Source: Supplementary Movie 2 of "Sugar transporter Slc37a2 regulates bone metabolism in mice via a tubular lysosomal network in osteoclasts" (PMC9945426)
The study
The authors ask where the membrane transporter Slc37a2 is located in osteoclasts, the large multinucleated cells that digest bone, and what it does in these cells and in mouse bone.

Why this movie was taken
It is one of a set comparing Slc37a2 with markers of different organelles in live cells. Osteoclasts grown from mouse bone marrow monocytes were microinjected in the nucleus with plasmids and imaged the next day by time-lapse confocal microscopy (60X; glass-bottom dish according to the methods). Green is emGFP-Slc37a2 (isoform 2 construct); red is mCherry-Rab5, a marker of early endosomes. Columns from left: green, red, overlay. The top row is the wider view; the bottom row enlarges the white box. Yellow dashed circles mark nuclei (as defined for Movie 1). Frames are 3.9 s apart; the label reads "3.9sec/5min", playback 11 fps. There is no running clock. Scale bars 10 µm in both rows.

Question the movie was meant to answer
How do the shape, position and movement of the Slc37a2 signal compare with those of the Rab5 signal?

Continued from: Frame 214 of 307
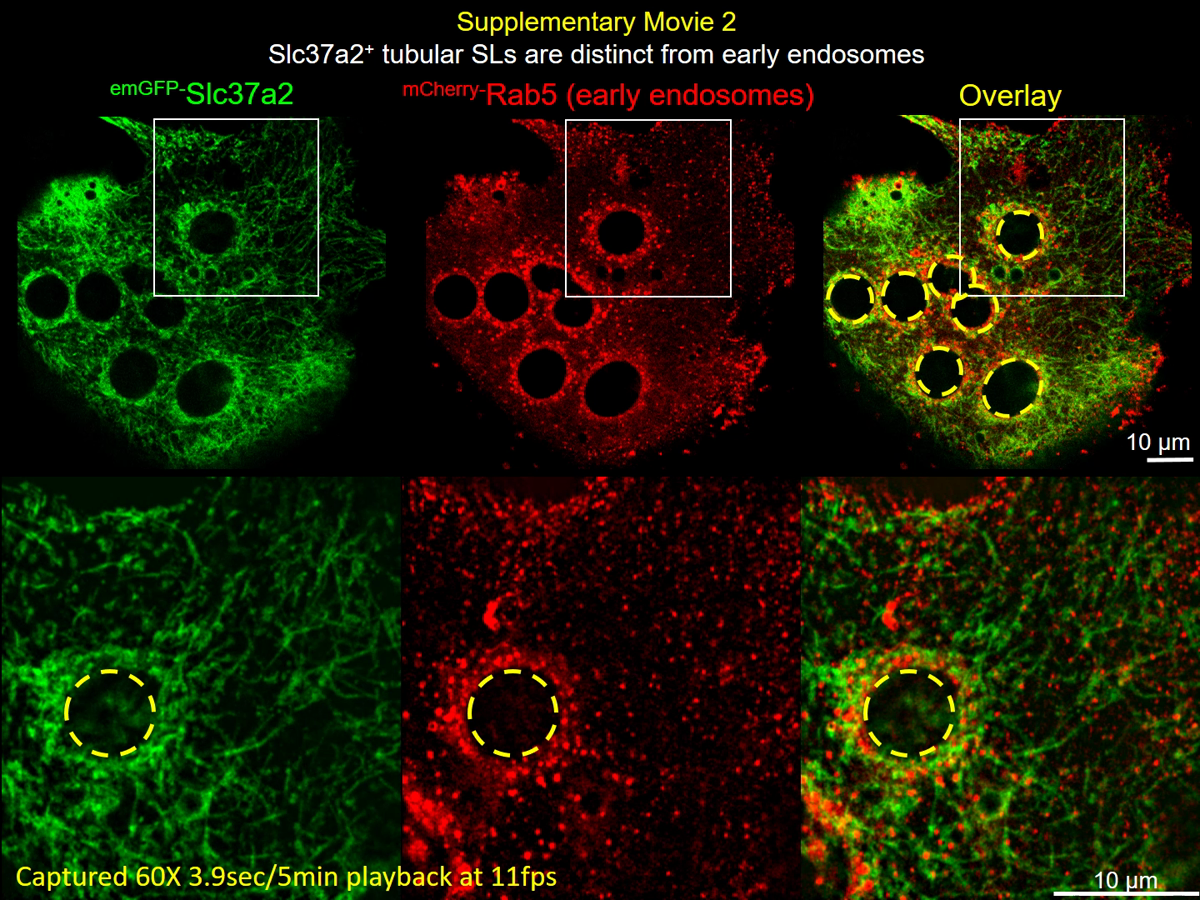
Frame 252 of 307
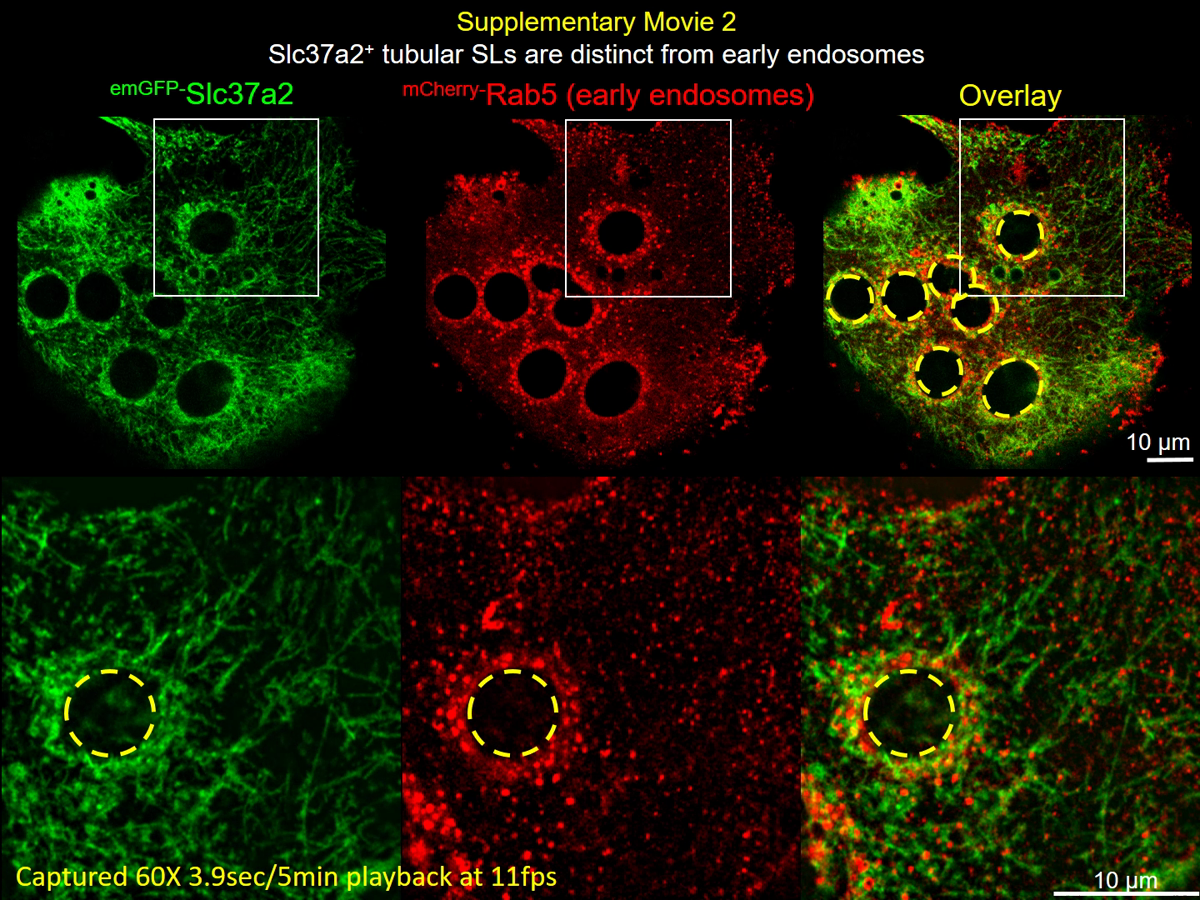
The Slc37a2 network adds aligned outward runs without giving up the slanting one. The tubules running from the lower side of the nucleus toward the cell edge stay on the same line throughout, though they look thinner and more broken toward the end, while straight, roughly parallel tubules now point from the upper side of the nucleus toward the cell edge and others cross the sparse cytoplasm. A line kept for a minute while its tubules thicken, split and thin fits carriers that come and go on a lasting track, probably a microtubule bundle.

The large Rab5 endosome stays anchored, but its smooth hook becomes an angular body with a short foot, a small lumen in that foot and a thin tail, as expected of a flexible extension or a rearranging cluster. Beyond the tail, Rab5 also forms a short straight rod, roughly 1 µm long, that appears during the interval and then stays still. It carries no matching Slc37a2 tubule, so a tubular shape alone does not make a membrane Slc37a2-positive.

Below the nucleus, the Rab5 haze around the vacuole dims somewhat and the Slc37a2 ring loses contrast, but the dark lumen stays in place, so a slight focus change explains this better than loss of the vacuole. Other peripheral Rab5 remains punctate, so separate carriers remain the better reading there; perinuclear overlap stays unresolved.

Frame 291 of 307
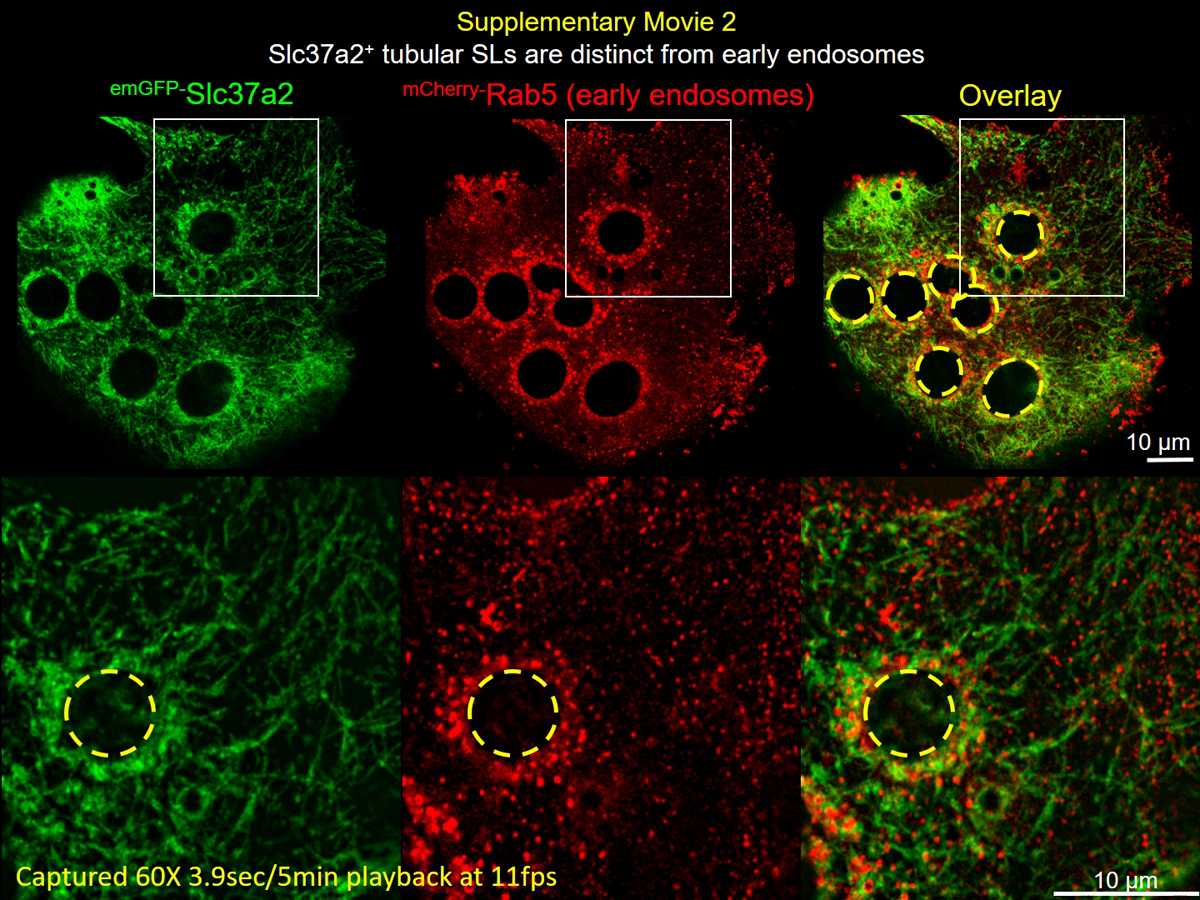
The vacuole below the nucleus comes into its sharpest view so far. Slc37a2 forms a distinct ring, about 2-3 µm across, around its dark lumen, while a fainter Rab5 haze surrounds the same space, strengthening early in the interval and still present at the end. The vacuole itself never left, so the change is one of focus and contrast. Slc37a2 probably lies on its limiting membrane, but the diffuse Rab5 could be on that membrane, in neighbouring endosomes or in cytosol excluded from the lumen, and the Rab5 puncta sit beside the ring rather than forming one, so shared identity is not shown.

Elsewhere the straight Slc37a2 tubules above the nucleus give way to curved, crossing ones, while the slanting run from the lower side of the nucleus toward the cell edge persists and looks thicker. Its survival while its neighbours are replaced makes it the clearest case here of a lasting track.

The large Rab5 endosome stays anchored, goes from its angular shape to a forked one, and ends as a compact, curved body with a small lumen at its foot. The short Rab5 rod beyond it has not moved. No Slc37a2 tubule visibly changes with either, and peripheral Rab5 stays punctate, so separate carriers still fit best there.

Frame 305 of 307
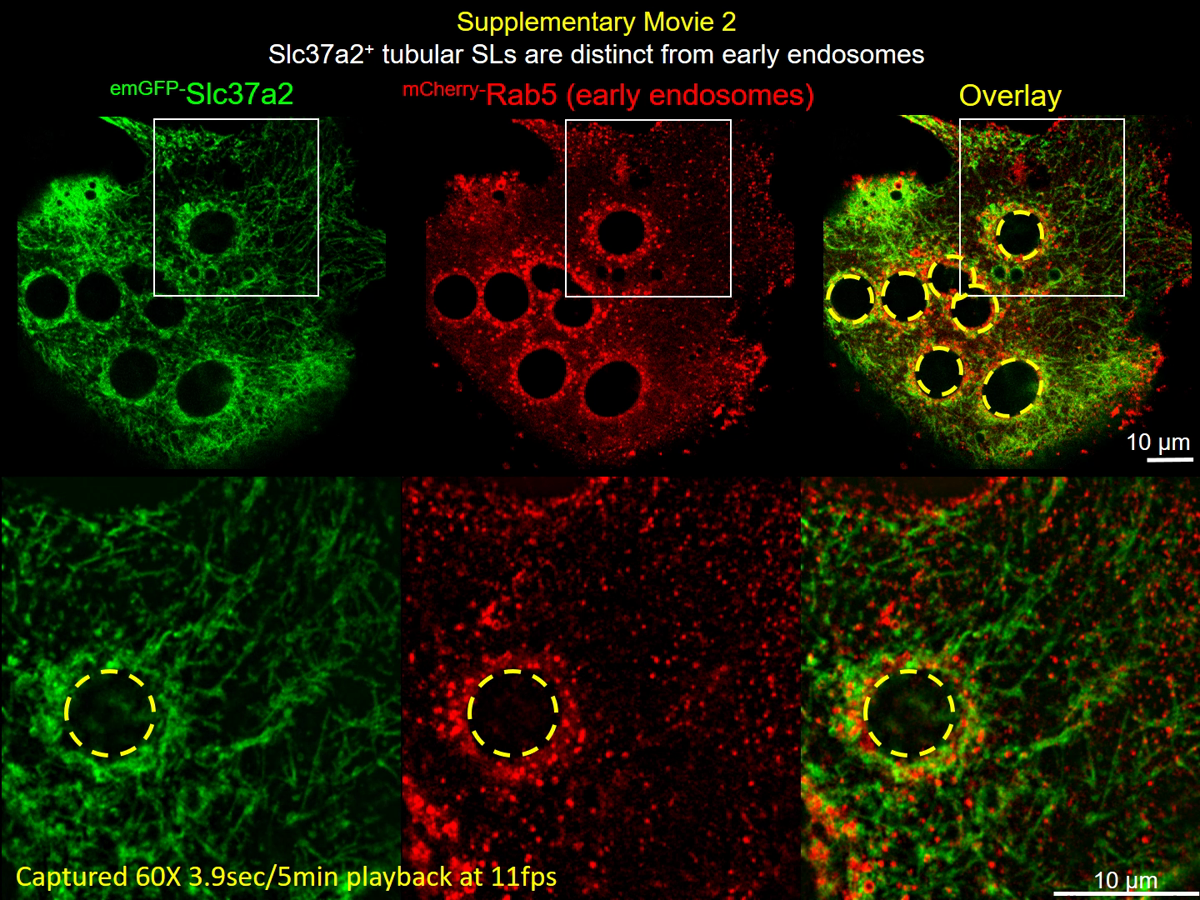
The slanting Slc37a2 track thickens further, with several tubules bundled along one line from beside the nucleus toward the cell edge. Through this 20 s interval a faint Rab5 streak follows the same line. At the earlier Rab5 line the label was sharp and covered part of one tubule; here it is diffuse and follows the brightest membrane, so signal bleed-through or cytosolic Rab5 around the bundle is at least as likely as endosomes using the track.

The vacuole below the nucleus stays ringed by Slc37a2. Its Rab5 haze holds until the last image and then drops, while the lumen becomes less dark, which suits a slight focus change rather than collapse. Their meeting there still does not show shared membrane.

Elsewhere Rab5 stays punctate, the short rod remains in place, and the large endosome, still close to the nucleus, loosens into separate pieces around its small lumen. Different shapes therefore favour largely separate compartments away from the nucleus, with occasional contact. Crowding in the collar leaves perinuclear overlap unresolved.

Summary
This osteoclast keeps two differently organised membrane systems in one cytoplasm. Slc37a2 marks a tubular web that thickens around the nucleus and is constantly rerouted. Rab5 marks mostly punctate early endosomes, packed in a perinuclear collar and scattered outward. The file repeats each captured image two or three times; its 111 distinct images at 3.9 s span about 7.2 min (about 30% less if the label's 5 min is the total).

The web had become aligned rods by frame 62 (1.4 min) and gathered one long outward track by frame 136 (3.2 min), which then fragmented. A slanting run below it formed by frame 205 (4.8 min) and lasted to the end (7.2 min), thickening as neighbours came and went. This suggests motor-driven transport along lasting, unlabelled microtubules; in fixed mouse osteoclasts, lysosomes do co-localise with tubulin near the cell edge [PMC5928161]. The large Rab5 endosome crept about 1.5-2 µm closer to the nucleus in the first 4 min and then stayed, repeatedly changing shape. A vacuole below the nucleus kept its Slc37a2 ring throughout. On bone, such tubules might deliver membrane to the ruffled border, but this movie shows no fusion or resorption.

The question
Partly answered, clearly so for shape. Away from the nucleus, Slc37a2 forms long, sometimes branching tubules, while Rab5 forms small separate puncta. Their fine patterns correlate only weakly there (about 0.19; the same measure gives about 0.86 for Slc37a2 and VAMP7 in Movie 1). That is above chance, so some contact or bleed-through remains. Exceptions are a Rab5 line along an Slc37a2 tubule (frames 70-95), a branched figure near frame 208, a still Rab5 rod without Slc37a2 (from about frame 233), and a faint streak at the end.

Movement differs less than it looks. Peripheral Rab5 puncta rearrange at least as fast as the tubules, and both signals change equally slowly in the collar, where their correlation is no higher than that between images taken minutes apart. Crowding can therefore account for much of the perinuclear overlap, but contact below the resolution limit is not excluded. Individual carriers were not tracked. The title calls the tubules "SLs" (presumably secretory lysosomes); no lysosomal marker is present here, though Movie 1 shows Slc37a2 tubules with LysoTracker. Both proteins are overexpressed, in one cell, both labels bleach (Rab5 to about half), and the two scale bars disagree by up to 1.5-fold, so sizes are approximate.

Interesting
First, one slanting Slc37a2 run holds its line for over 2 min (frames 205-305) while its tubules split and bundle. Stable microtubules may serve as reusable routes. I am confident of the persistence, less of the cause. Imaging labelled microtubules, then adding nocodazole or inhibiting kinesin or dynein, would test it.

Second, Rab5 membrane sometimes becomes tubular: the large endosome goes from rounded to triangular (frame 136), hooked (frame 214) and looser (frame 305) with a small lumen at its foot, and a Rab5 line joins an Slc37a2 tubule (frames 84-95). It could be a sorting endosome extending tubules that share tracks with Slc37a2 carriers. The shapes are clear; the mechanism is a guess. Volumetric super-resolution imaging with internalised cargo and a retromer or sorting-nexin marker would test it.

Third, an Slc37a2-ringed vacuole, about 2-3 µm across, stays below the nucleus throughout, with Rab5 puncta at its rim (frames 62 and 291). It might be a macropinosome or a swollen lysosome that exchanges membrane with the tubules. Its persistence is certain, its identity not. Fast z-stacks with fluorescent dextran and LAMP1, using endogenously tagged proteins, would test this.

